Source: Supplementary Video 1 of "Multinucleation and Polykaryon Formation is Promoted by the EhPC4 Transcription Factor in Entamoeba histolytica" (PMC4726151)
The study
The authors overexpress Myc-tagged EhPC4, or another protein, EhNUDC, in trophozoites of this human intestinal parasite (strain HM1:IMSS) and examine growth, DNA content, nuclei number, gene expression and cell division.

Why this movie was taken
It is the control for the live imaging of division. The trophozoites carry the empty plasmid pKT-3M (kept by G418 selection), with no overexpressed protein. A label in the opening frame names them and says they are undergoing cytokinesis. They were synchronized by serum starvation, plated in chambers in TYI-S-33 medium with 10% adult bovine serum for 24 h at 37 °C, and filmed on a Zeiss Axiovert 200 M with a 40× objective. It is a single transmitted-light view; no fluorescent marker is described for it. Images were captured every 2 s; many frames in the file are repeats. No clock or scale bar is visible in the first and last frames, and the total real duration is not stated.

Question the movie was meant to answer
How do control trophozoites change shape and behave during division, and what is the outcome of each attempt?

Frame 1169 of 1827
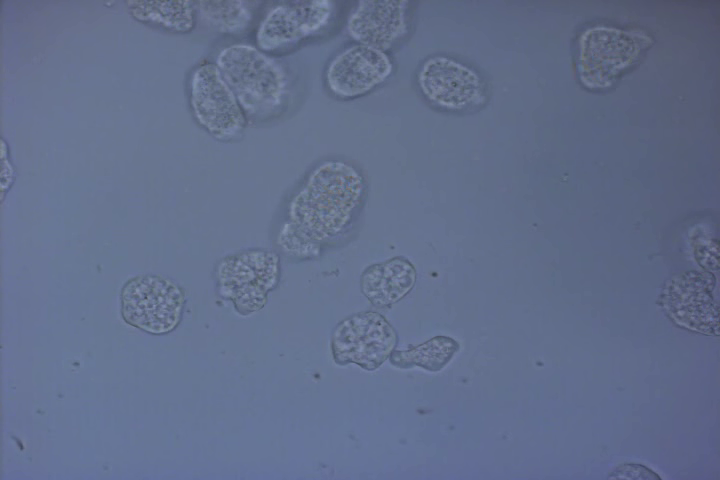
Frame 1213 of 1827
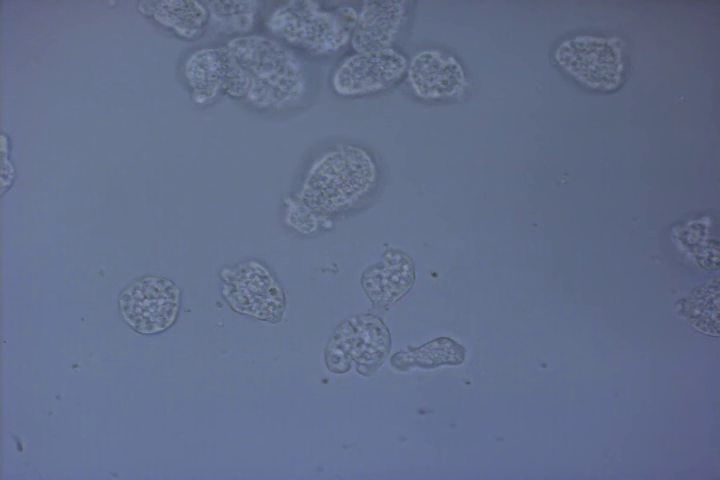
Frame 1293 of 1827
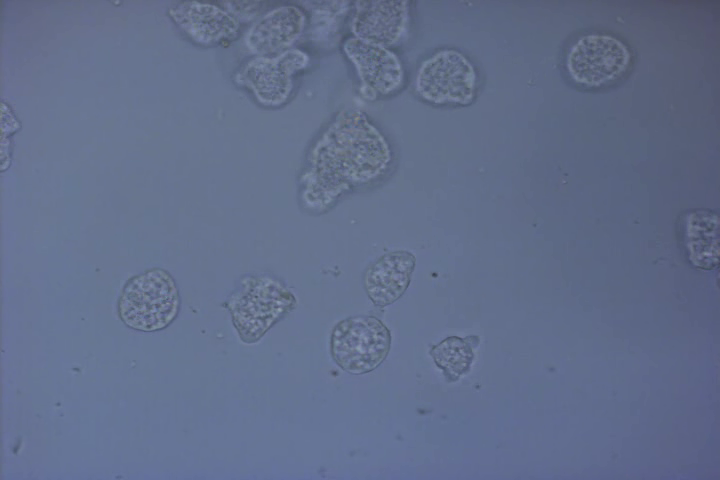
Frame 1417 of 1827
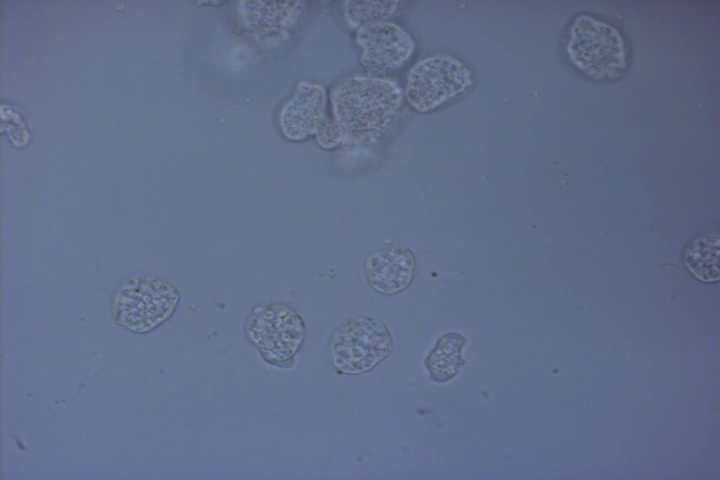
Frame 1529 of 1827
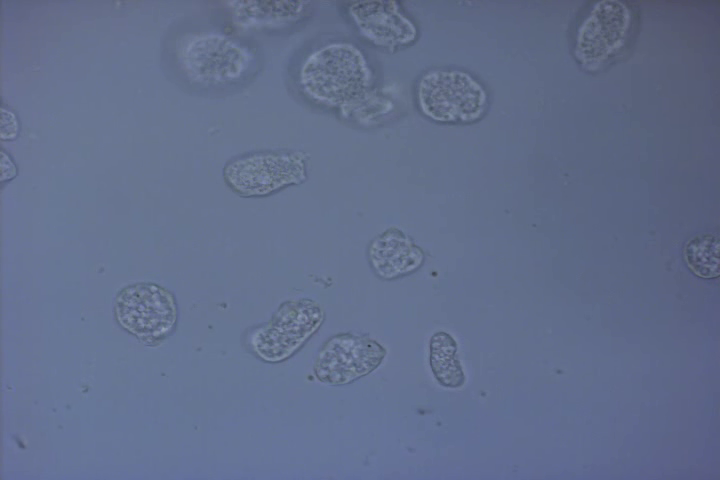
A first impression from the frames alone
The bridge thins and breaks while both bodies are nearly round and hardly moving apart. In this amoeba the final step is usually attributed to the halves crawling apart. Here the bridge thins at nearly constant length, and the bodies are compact and close to their earlier places at 1251, 1355 and 1408, without large opposed fronts. Cortical constriction, surface tension or drainage of the thread may therefore do most of the late thinning, with only modest pull. This is inference from shape; no force is measured.

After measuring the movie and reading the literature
Amoeba halves hold, tug, then thread snaps
In one dividing amoeba the bridge joining the two halves narrowed by roughly half while the halves stayed about the same distance apart, but they had pulled apart just before, pulled slightly again before the bridge snapped, and the ends then sprang back.

What is untested comes first: no force, inhibitor, adhesion or cutting test exists in these movies, so the cause of the late thinning is open. The key phase is seen in 1 of 3 measured breaks.

In that control pair the two bodies hold a near-constant distance while the bridge between them narrows, but this is one phase in a sequence that also contains pulling.

The pair was tracked on non-repeated images and re-measured at three thresholds. Drift was small and no splice marks the break. From 1021 to 1213 the bodies moved from about 57 to 74 px apart as the bridge narrowed from 39 to about 15 px, with lobes at their outer poles. Throughout the earlier record, wide bridge goes with short separation, as expected for pulling. From 1225 to 1345, about 40 s, separation stayed near 73 px while the bridge lost about 40-50% of its width. This holds at two of three thresholds and by eye; the third does not detect the pale bridge. Bridge length was only roughly constant. Pole-to-pole length did not grow, though early values may include debris and lobes.

Separation then rose from 70.7 to about 75.5 px with new lobes. The thread broke between 1413 and 1417. In that one image the gap grew from 21 to 31 px and the centroids jumped 7 px, while the outer poles barely moved, and the cone on the upper body rounded up. The likely meaning, an inference, is release of tension. A still pair can hold a taut thread, so lack of motion is not lack of force. The largest separation, to about 113 px, came after the break.

The other movies, both with overexpressed protein, gave one break each. In movie 2 a very thin thread lasted through lengthening and shortening and broke when short; its width is not measurable. In movie 3 most thinning went with stretching, with only 22 to 19.5 px during the final hold. Both broke without steady separation; neither clearly repeats thinning without stretch.

The paper states that the cells pull in opposite directions, causing tension and forming a bridge that is cleaved. Fig. 3G shows this same pair, but its panels skip the thinning and break. Earlier work in this species reports independent mechanical severing, and a Dictyostelium model gives late furrow thinning to Laplace-like pressure. What remains new is one pair's time course: a new case of a known kind.

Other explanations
Rivals overlap, so percentages do not sum to 100.
1. Active actomyosin constriction in the hold phase, about 35%. For: narrowing without stretch. Against: no marker; cannot be told from passive tension.
2. Passive surface tension or drainage in the hold phase, about 35%. For: bodies round up while the bridge narrows. Against: thread persists for tens of seconds with a bead; no pinch law testable at this resolution.
3. Static stored pull from anchored bodies, about 50% contributing. For: cone until the break, then snap-back. Against: no traction measured; the snap-back could also be cortical tension in the thread.
4. Steady crawling apart alone, about 10%. For: inverse width-separation relation before 1213 and movie 3. Against: flat or falling separation at 1225-1365.
5. Focus, twisting or segmentation artefact in the apparent narrowing, about 20%. For: pale bridge, one of three thresholds fails. Against: narrowing seen by eye, and a real break follows.
6. Helper cell cutting, under 5%. The small neighbour leaves the lower body by about 1229-1249 and is away from the bridge at the break.

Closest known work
Nearest in this species: PMC2659751 (passages opened). E. histolytica halves pull apart and form a thin bridge severed mechanically, independently in 18/40 divisions, by helpers in 14/40; 8/40 abort. Same: independent rupture of a thin bridge. Left as new: only a width and separation time course for one pair, with a hold phase.
Nearest in mechanism: PMC3343096 (passages opened). Dictyostelium model: traction or myosin starts the furrow, Laplace-like pressure does most of the shape change, then bridge dwelling; mitotic cells do not divide simply by crawling apart. Same idea; other organism, and final severing not modelled.
PMC6562445 (passages opened): Dictyostelium traction directed to the furrow drops when a midwife cell cuts the connection; consistent with tension, but helper-assisted.
PMC9730121, PMC5823655 (search openings only): bridge tension and force-driven abscission in animal cells.
E. invadens furrow-dynamics work (Biron, Moses) is recalled from memory only; the search did not return it.

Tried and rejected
Rejected: drift and splice as cause; helper cutting, by position. Not used as evidence: width dips at 1213 and about 1325 (segmentation failures); threshold 1.9 before 1300; movie 2 thread width (values 0-4 px, unreliable). Not run: a mask-independent width measure, pole-to-pole with debris removed, a pinch-law fit, and a survey of further divisions. Not possible here: force, inhibitor, adhesion and thread-cutting tests.

